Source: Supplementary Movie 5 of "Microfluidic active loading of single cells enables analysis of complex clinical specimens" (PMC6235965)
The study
The authors built a camera-triggered system that controls the entry of particles from a wide sampling channel into a narrow measurement channel (about 20 µm wide) leading to mass sensors. Software analyses bright-field images live and switches pressures between fluidic states (load, seek, queue, reject).

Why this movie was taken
It shows the whole system running on a bead sample (no cells; the paper's calibration beads are polystyrene). It is a screen recording. Left: indicator lights for the fluidic state. Middle: live bright-field image of the channel junction with detection boxes: green (ROI 1) and yellow (ROI 2) in the sampling channel, purple (ROI 4) at the measurement channel entrance, red (ROI 3) for imaging what has entered. Upper right: background-subtracted green box. Lower right: "b. particles", apparently the detected particle shape in red (not explained), beside lights for singlet, doublet, multiple singlets or debris. No clock or scale bar; playback speed not stated; many frames are repeats.

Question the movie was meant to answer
How does the system respond to the different particles that reach the junction, and what happens to each one?

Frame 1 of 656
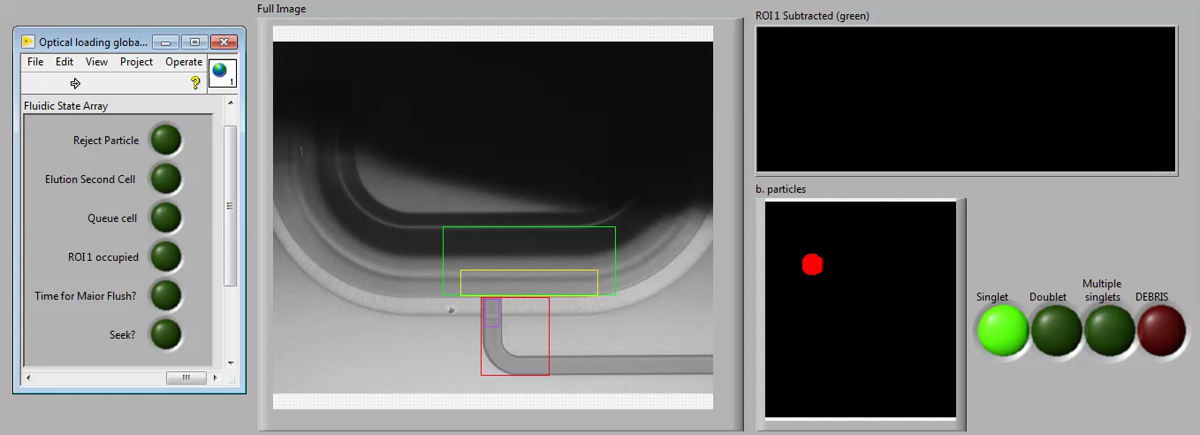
Polystyrene beads, carried in fluid, travel along a wide U-shaped sampling channel, and at the base of the U a side channel about 20 µm wide leads off toward the mass sensors. The beads have no motility. At this scale flow is laminar and inertia negligible, so a bead goes where the local streamline takes it and changes course almost as soon as the pressures change. That lets software act as a gate: it looks for a bead near the junction, judges its shape, and seeks, loads, queues or rejects by shifting pressures. In the authors' companion diagrams, Queue pushes a second particle back up the sample arm so that loading events stay a minimum time apart. The purpose is to deliver particles to the sensor one at a time, because two beads together, or a clump, would be weighed as one.

At present the junction is between arrivals. Two touching beads lie faintly visible high in the left arm, but the background-subtracted view of the detection zone is empty, no bead is at the measurement entrance, and none of the fluidic-state lights is lit, including Seek. The Singlet light is on beside one compact, round detected shape, as expected for a lone bead. With no lone bead in view, this is probably the stored result from an earlier particle that has already moved down the measurement channel, though this frame alone cannot show that.

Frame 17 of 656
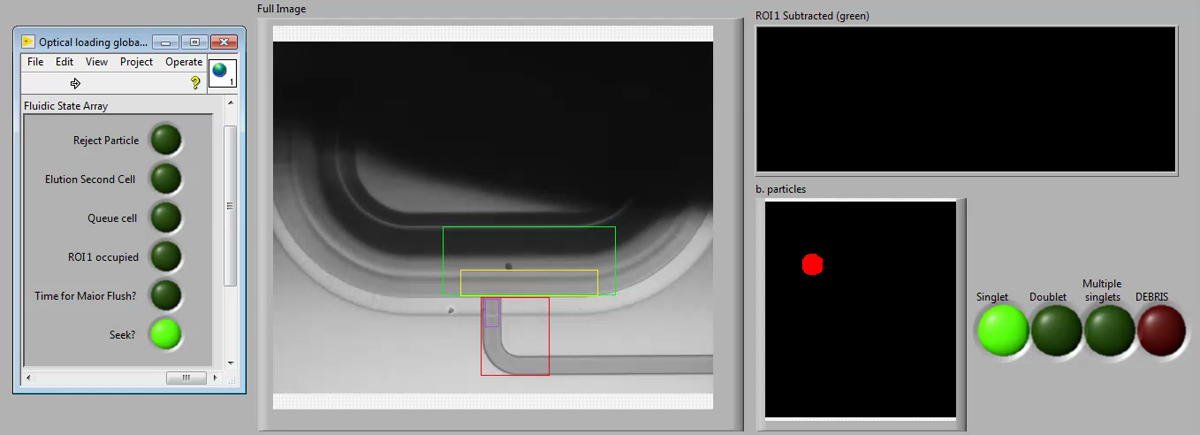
The gate has moved from idling to searching, and flow has brought a bead pair to the junction. Two beads lying close together appear in the left arm of the sampling channel and creep back up it, away from the junction, while no state light is on. This suggests a small residual flow toward the left arm. Seek then comes on, and the pair is swept down the arm toward the junction within a few frames; by the current frame a dark, compact particle sits in the detection zone, just right of and above the measurement entrance. Seek therefore drives a much faster flow along the sampling channel than the idle drift.

The compact particle is most likely that same pair, turned so that one bead lies behind the other, because it continues the pair's path and no other bead is in view. The software has not yet registered it: ROI 1 occupied is off and the subtracted view is empty, probably from a processing or display delay. The unchanged Singlet verdict therefore still looks like a stored result, not a judgement on this particle.

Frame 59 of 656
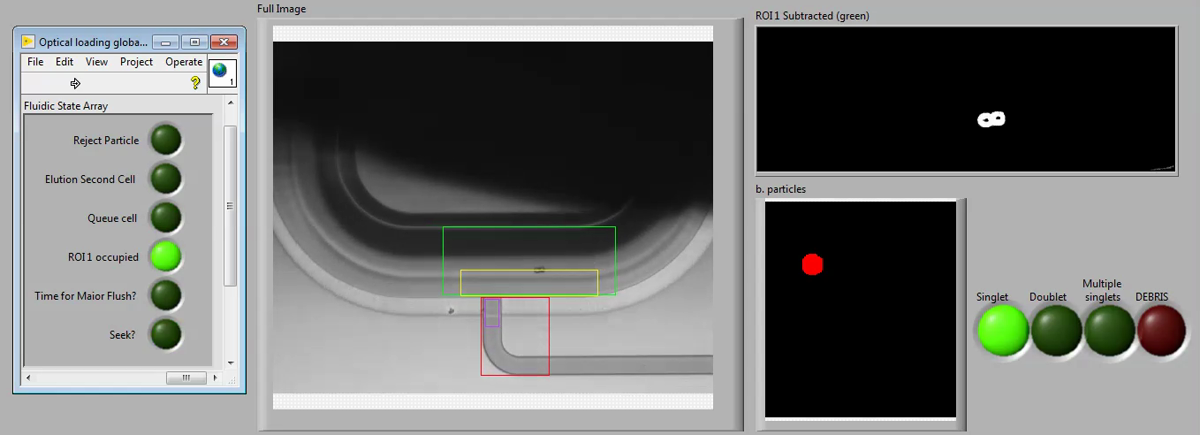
The gate has found the bead doublet, queued it, and found it again. After the compact particle appeared, the pair lay just left of the measurement entrance, its two beads now side by side, with Queue and ROI 1 occupied lit. With Queue still on, it was next far up the right arm, where only a faint trace shows. The subtracted view runs one update behind: it first outlined the compact shape, then two touching beads after the live zone had emptied. This supports the reading that the compact particle was the pair turned.

In the authors' companion diagrams Queue reverses flow to push a particle back up the sample arm and delay it. The rapid carriage into the right arm fits that, and a recently accepted particle, the likely source of the stored Singlet verdict, could explain why a delay is needed. All state lights then go out and Seek resumes. A joined pair now comes back from the right and sits to the right of the entrance, with ROI 1 occupied lit and Seek off. It is probably the same doublet. Singlet stays lit despite two beads in view, so classification awaits a later step.

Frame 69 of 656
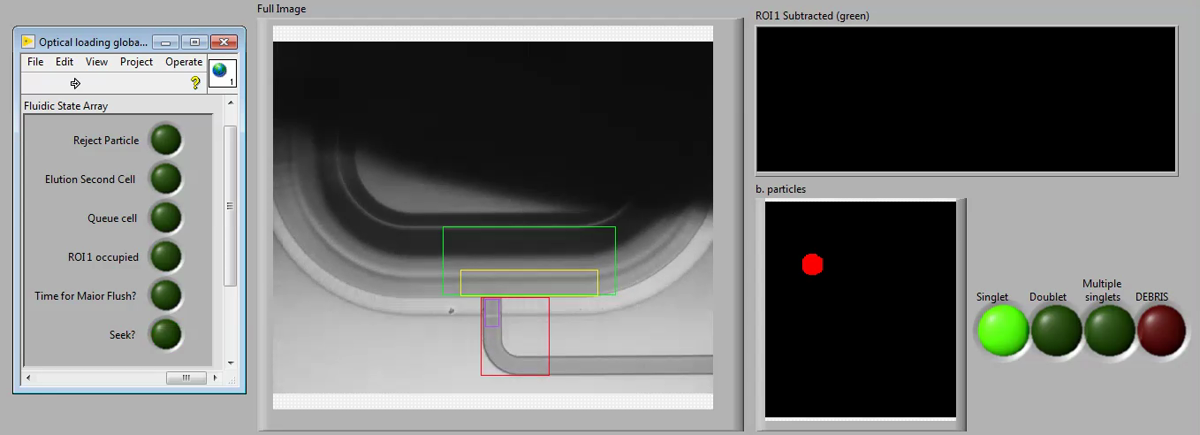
The doublet is not loaded: flow reverses and carries it back up the right arm it came from. The joined pair had been moving toward the measurement entrance and lay to its right, still short of it, when ROI 1 occupied was lit. It next appears well up the right arm and is then gone from view, with no bead in the measurement channel.

Since beads this small do not coast, this change of direction means the fluid itself reversed. An overshoot would have carried the pair on past the entrance instead. The reversal matches the earlier one that came with Queue, so the gate is probably holding the pair back again, although Queue was not seen lit this time and may have been too brief to show. Reject Particle stays dark.

All state lights are now off, the subtracted view is empty and the junction looks clear. Singlet and its round shape persist even after the pair leaves, further supporting a stored verdict. The pair probably lies just out of view in the right arm, where a new search could retrieve it.

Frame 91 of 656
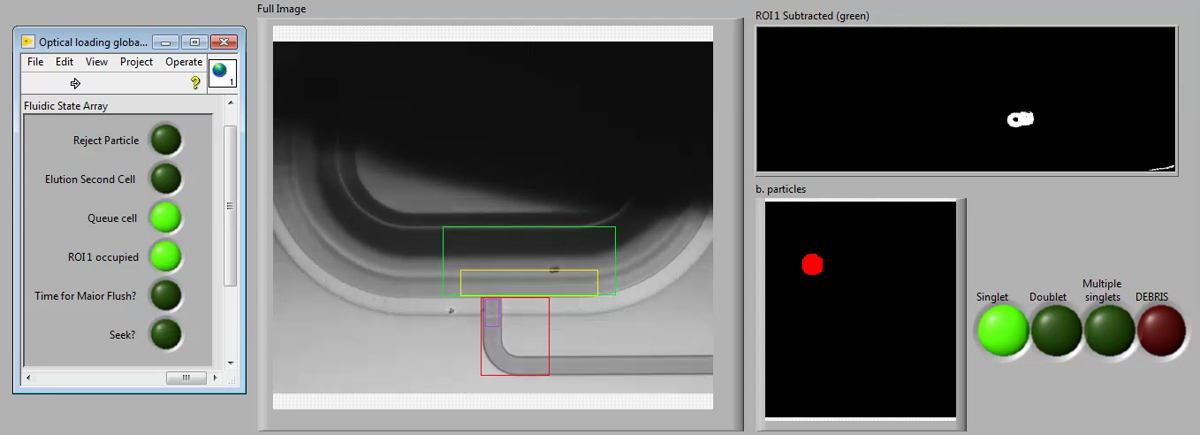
The gate has searched again, drawn a bead pair back from the right arm, and queued it. With all state lights off the junction stays clear. Seek then comes on, and two touching beads come down the right arm and move leftward into the detection zone, where ROI 1 occupied lights. By the current frame the pair sits above and to the right of the measurement entrance, Seek is off, and ROI 1 occupied and Queue are both lit. The live view and the subtracted outline agree in shape and nearly in place, so the software is responding to this pair.

Its return down the arm by which the last doublet left makes it very probably the same doublet, retrieved by leftward search flow. Queue was lit once before, and that pair was carried away into the right arm. In the authors' companion diagrams Queue sends a particle back up the sample arm to space out loading events. The pair may therefore be about to be held back again. Singlet is unchanged, so the pair has not yet been classified.

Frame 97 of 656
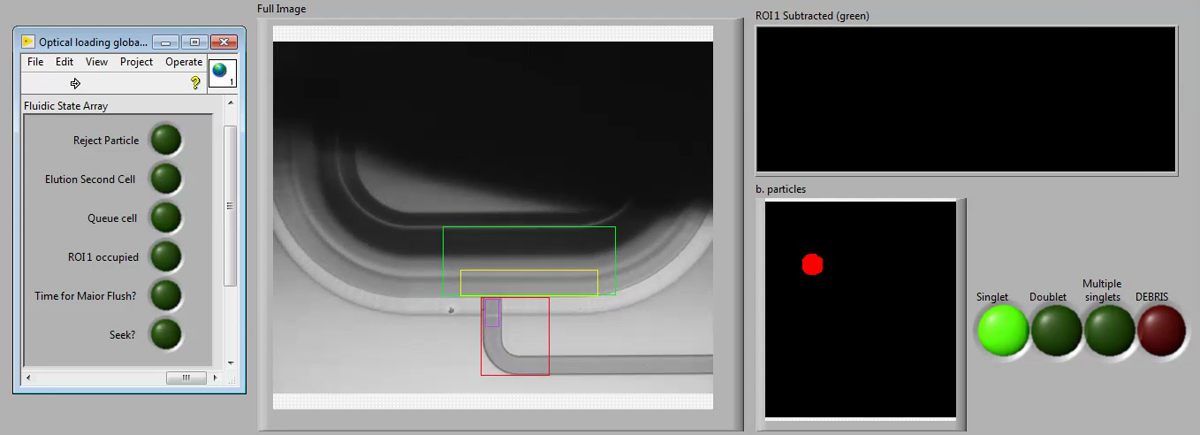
Queuing sends this pair away from the measurement entrance, as a delay rather than a failed load. Queue switches off while ROI 1 occupied stays lit, and the two touching beads, which had been moving left, now shift right. They are then gone from view, with no bead in the measurement channel. The pair has thus been turned back short of the entrance in the same way as before. Its final exit was not captured, but it was heading for the right arm. The beads stay joined while moving, so they are probably stuck together.

This supports the view that Queue reverses the flow along the sampling channel, as the authors' companion diagrams show. The beads also ride at the upper edge of ROI 2, away from the wall with the side opening. A side channel draws first from streamlines near that wall, but the reversal explains the loss without needing this. The pair would be kept waiting upstream, where it can be found again, and Reject Particle stays dark.

All state lights are now off, and the unchanged Singlet verdict indicates no new classification.

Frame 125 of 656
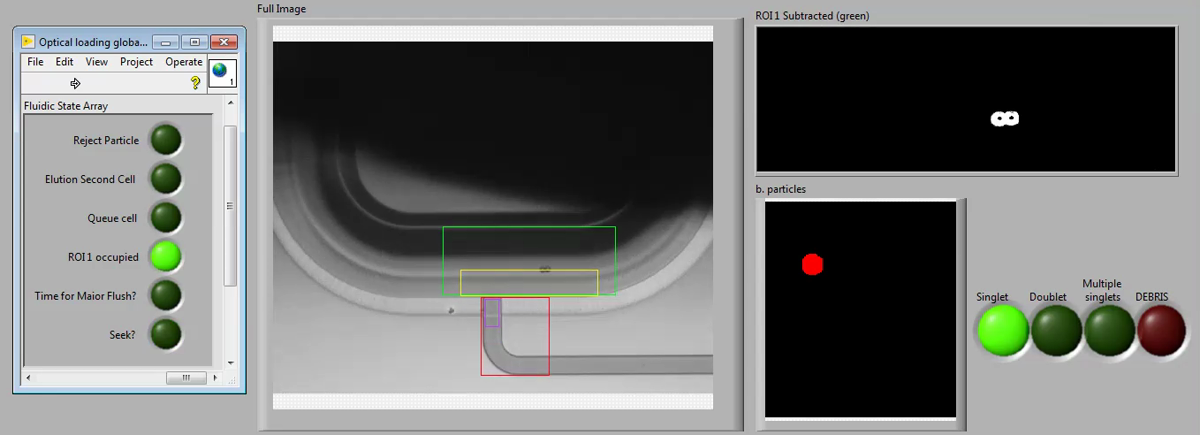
The gate has repeated its search and again drawn back a joined pair, most likely the doublet it just sent away. The junction stays clear while all state lights are off. Seek then comes on, and two touching beads emerge from the right arm and move leftward into the detection zone. By the current frame they sit to the right of the measurement entrance, with Seek off, ROI 1 occupied lit and Queue not lit.

The pair again rides along the upper edge of ROI 2, lying lengthwise along the channel, much as it did before leaving. Slow laminar flow is nearly reversible, so reversed pressures bring a bead pair back along almost the same streamline, which explains its return at the same distance from the wall. A new doublet remains possible, but the route and height match. The unchanged Singlet result shows no new verdict, and the pair's fate is still open.

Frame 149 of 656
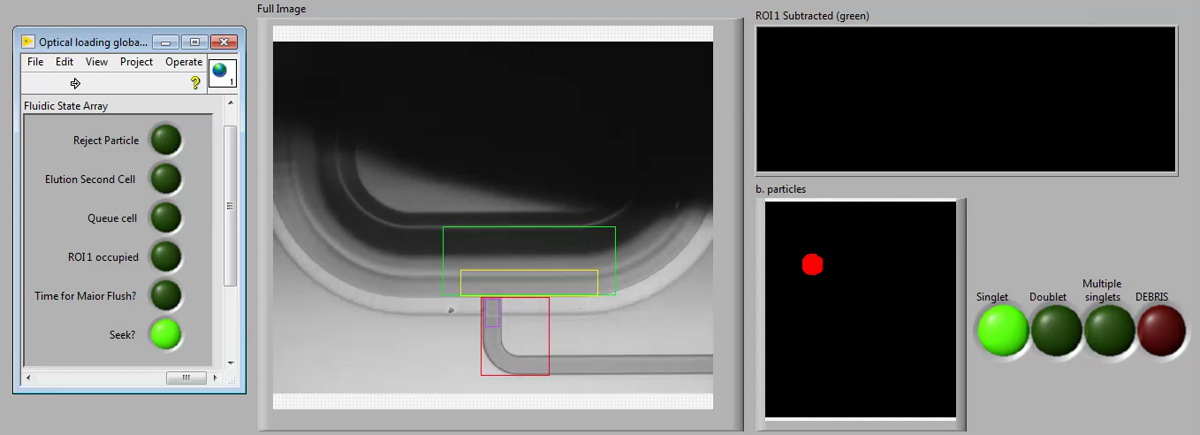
The same doublet is being moved back and forth by flow reversal, now seen directly. The joined beads leave the detection zone into the right arm, then creep back with all state lights off until their leading edge touches ROI 1. ROI 1 occupied lights, a sliver shows in the subtracted view, and the pair is at once carried back up the arm and out of view. This directly supports my earlier guess that the repeated doublets are one retrieved pair.

The slow return without Seek shows that the idle flow runs gently leftward, as the creep up the left arm at the start also suggested. The flow into the right arm is therefore not a residual drift: it starts only after a detection, as expected if each detection now triggers queuing. Queue itself is not seen lit, so the command is inferred. ROI 1 occupied and the sliver linger after the beads have left, another sign of lagging readouts.

The lights then go out, and Seek comes on with the detection zone empty. Singlet stays unchanged, so nothing new has been classified.

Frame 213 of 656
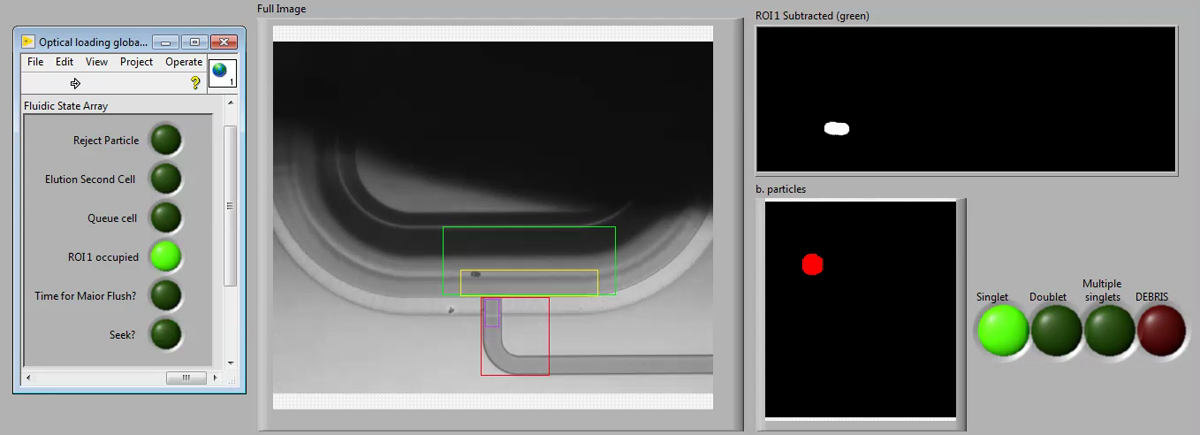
Seek draws the doublet back from the right arm, but it overshoots the measurement entrance, and two further searches shift it about on the far side. With Seek on, the joined beads re-enter from the right; next they are in the left arm with Seek off, having passed the side opening. Unlike before, no reversal carries them back into the right arm, so queuing may have ended. With the lights off they drift slowly farther up the left arm, roughly 1 µm per frame if the narrow channel is 20 µm wide.

Seek then comes on and brings the pair back toward the junction. ROI 1 occupied lights briefly as it retreats leftward, and it resumes its slow drift up the arm. A second Seek drives it in again. By the current frame the doublet lies above and slightly left of the entrance, with ROI 1 occupied lit and a matching outline, but no Queue. The searches thus move it rightward as well as leftward, while the idle flow runs leftward. A particle left of the opening is therefore drawn away from it between searches. Detection lags: only a sliver registers when the pair is already inside ROI 1. Singlet is unchanged, so there is still no verdict.

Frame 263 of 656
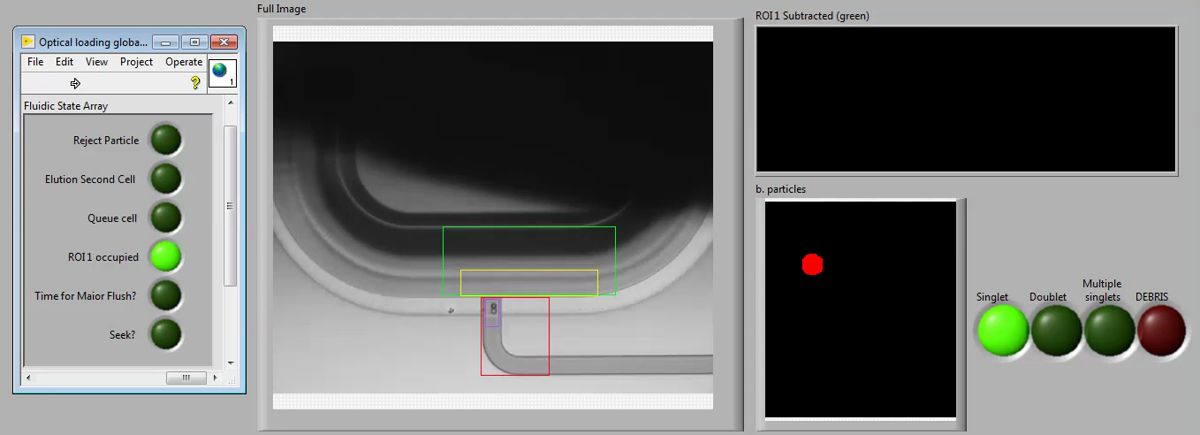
The doublet finally loads: flow draws it out of the sampling channel and into the measurement entrance. It is first carried into the left arm, swings back to the edge of ROI 1, and drifts slowly left while ROI 1 occupied goes out. Seek then lights briefly and sweeps the pair rightward past the entrance. ROI 1 occupied comes on and stays on, and the pair moves slowly and steadily back left and toward the wall. It tilts, its leading bead nearer the opening, and now sits in ROI 4 with its two beads in line along the narrow channel.

That turn fits streamlines converging into the opening, which pull the nearer bead ahead and align the pair with the flow. The slow leftward flow had earlier carried the pair away from the opening when it lay to the left; starting from the right, the same flow delivers it.

Queue is not lit, and no reversal interrupts the approach, so slow inward flow appears to belong to the ROI 1 occupied state when queuing is off. That light lags behind its empty subtracted view. Singlet is unchanged, so the loaded doublet still awaits its verdict, and rejection remains possible.

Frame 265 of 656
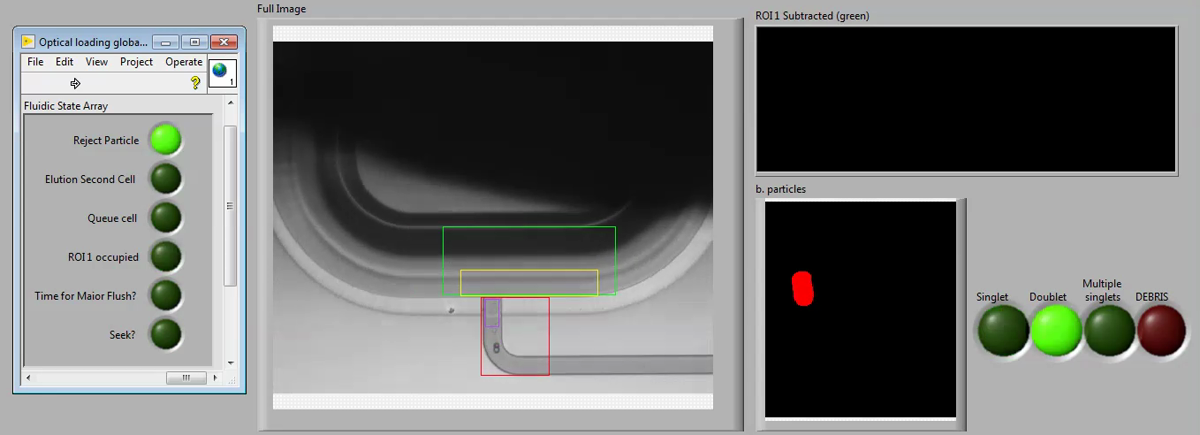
The gate now judges what it has loaded: the doublet is recognised as two beads and ordered out before it can be weighed. Flow carries the joined pair past ROI 4 and partway down the narrow channel, still short of the bend, with its beads in line. There the verdict switches from Singlet to Doublet, the detected shape becomes a single elongated body, and Reject Particle lights as ROI 1 occupied goes out. This confirms that the long-lit Singlet was a stored result and that classification waits for entry.

The two touching beads merge into one outline, so length relative to width probably separates a doublet from a round singlet. The authors' companion diagram likewise turns the image at the entrance into a binary shape for this decision. Because Reject lights only now, the earlier departures were not rejections; delay by queuing explains them better.

The pair has not yet visibly reversed. Rejection should push fluid back toward the sampling channel, but that remains to be seen.

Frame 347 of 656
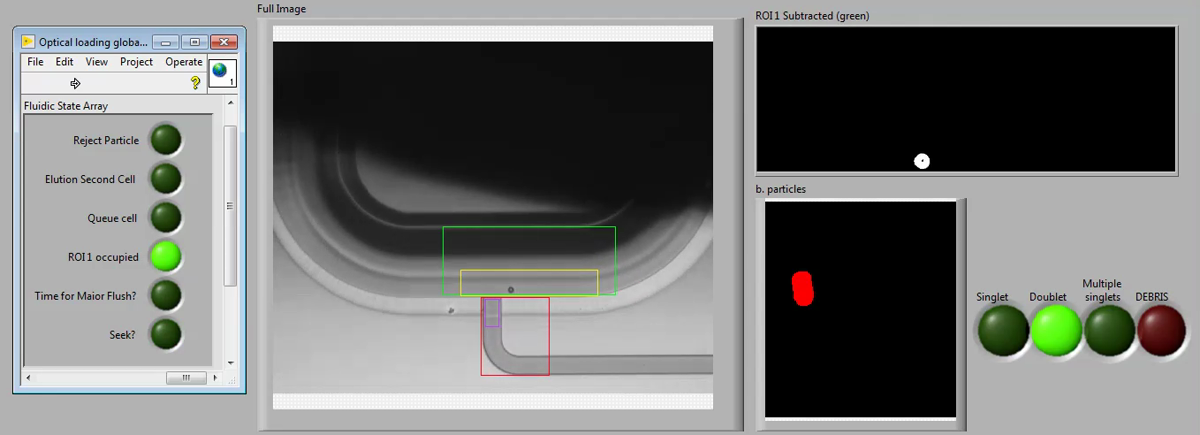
Rejection succeeds: outward flow clears the doublet from the narrow channel, and the gate finds a single bead. The pair at first runs on round the bend, so the reversal takes a few frames to bite. It then stops, returns round the bend, tumbling, goes back up the narrow channel and emerges into the left arm. Reject is already off during most of this return. Its two beads stay together. With the lights off it drifts slowly up the left arm.

An elongated particle next appears in the right arm, probably the pair swept across at the start of a search. With Seek lit, the doublet is back in the left arm while a lone bead is in the right arm, so the lone bead is a separate particle and not half of the pair. Seek draws it into ROI 2, ROI 1 occupied lights, and it slows to a fairly steady leftward drift, roughly 1 µm per frame. It edges toward the wall and is now just above and right of the measurement entrance.

Queue does not light, so no delay is imposed after a rejection, which sends nothing to the sensor. Doublet is now the stored verdict; this bead remains unjudged and unloaded.

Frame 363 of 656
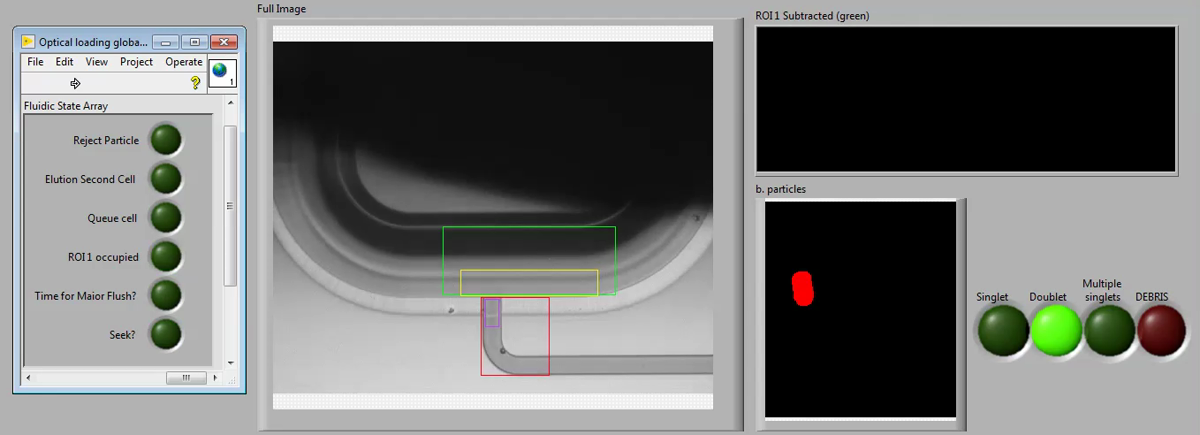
The gate loads the lone bead on its first slow approach. Flow carries it the last short distance left and down to the wall, then the side opening draws it in through ROI 4, and it now sits at the bend of the narrow channel. The bead creeps along the wide channel but moves much faster once inside. This fits fluid speeding up as it converges into a smaller cross-section.

A slow flow from the right and a path close to the wall both favour capture. Queue and Seek stay dark, as when the doublet loaded, so loading probably belongs to the ROI 1 occupied state. That light and the subtracted outline persist after the bead has entered, then both clear, showing the same display lag as before.

Doublet and its elongated shape still describe the earlier pair, so this bead has no verdict yet, and Reject Particle is off. A second particle has come into view up in the right arm. It is compact and round, so it looks like another single bead, well away from the opening.

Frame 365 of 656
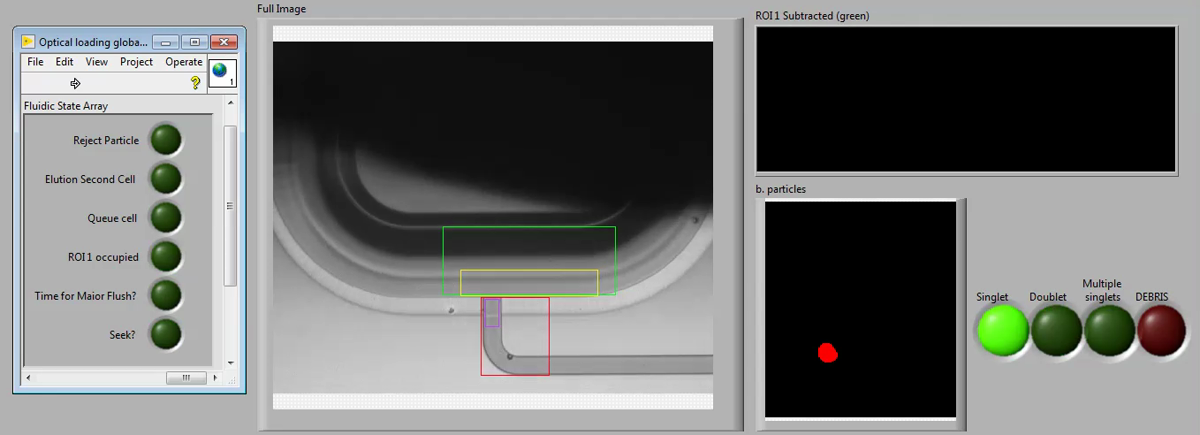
The gate accepts the lone bead, at least so far: it is judged a single particle, and no rejection follows. The verdict switches from Doublet to Singlet, and the elongated shape is replaced by one compact, round body, while Reject Particle stays dark. The doublet, by contrast, showed Reject lit together with its verdict. The same check after entry has therefore given opposite outcomes, fitting a gate that passes only particles whose mass reading would come from one bead.

The detected shape lies in its panel about where the bead lay within ROI 3 a moment ago, so that panel probably shows ROI 3 and the verdict came from an image taken at the bend. Flow has since carried the bead slightly farther round the bend, toward the sensor side, with no sign of reversal. It is still in ROI 3, so delivery is not yet shown. The small particle in the right arm has barely moved, which suggests little flow along the sampling channel there.

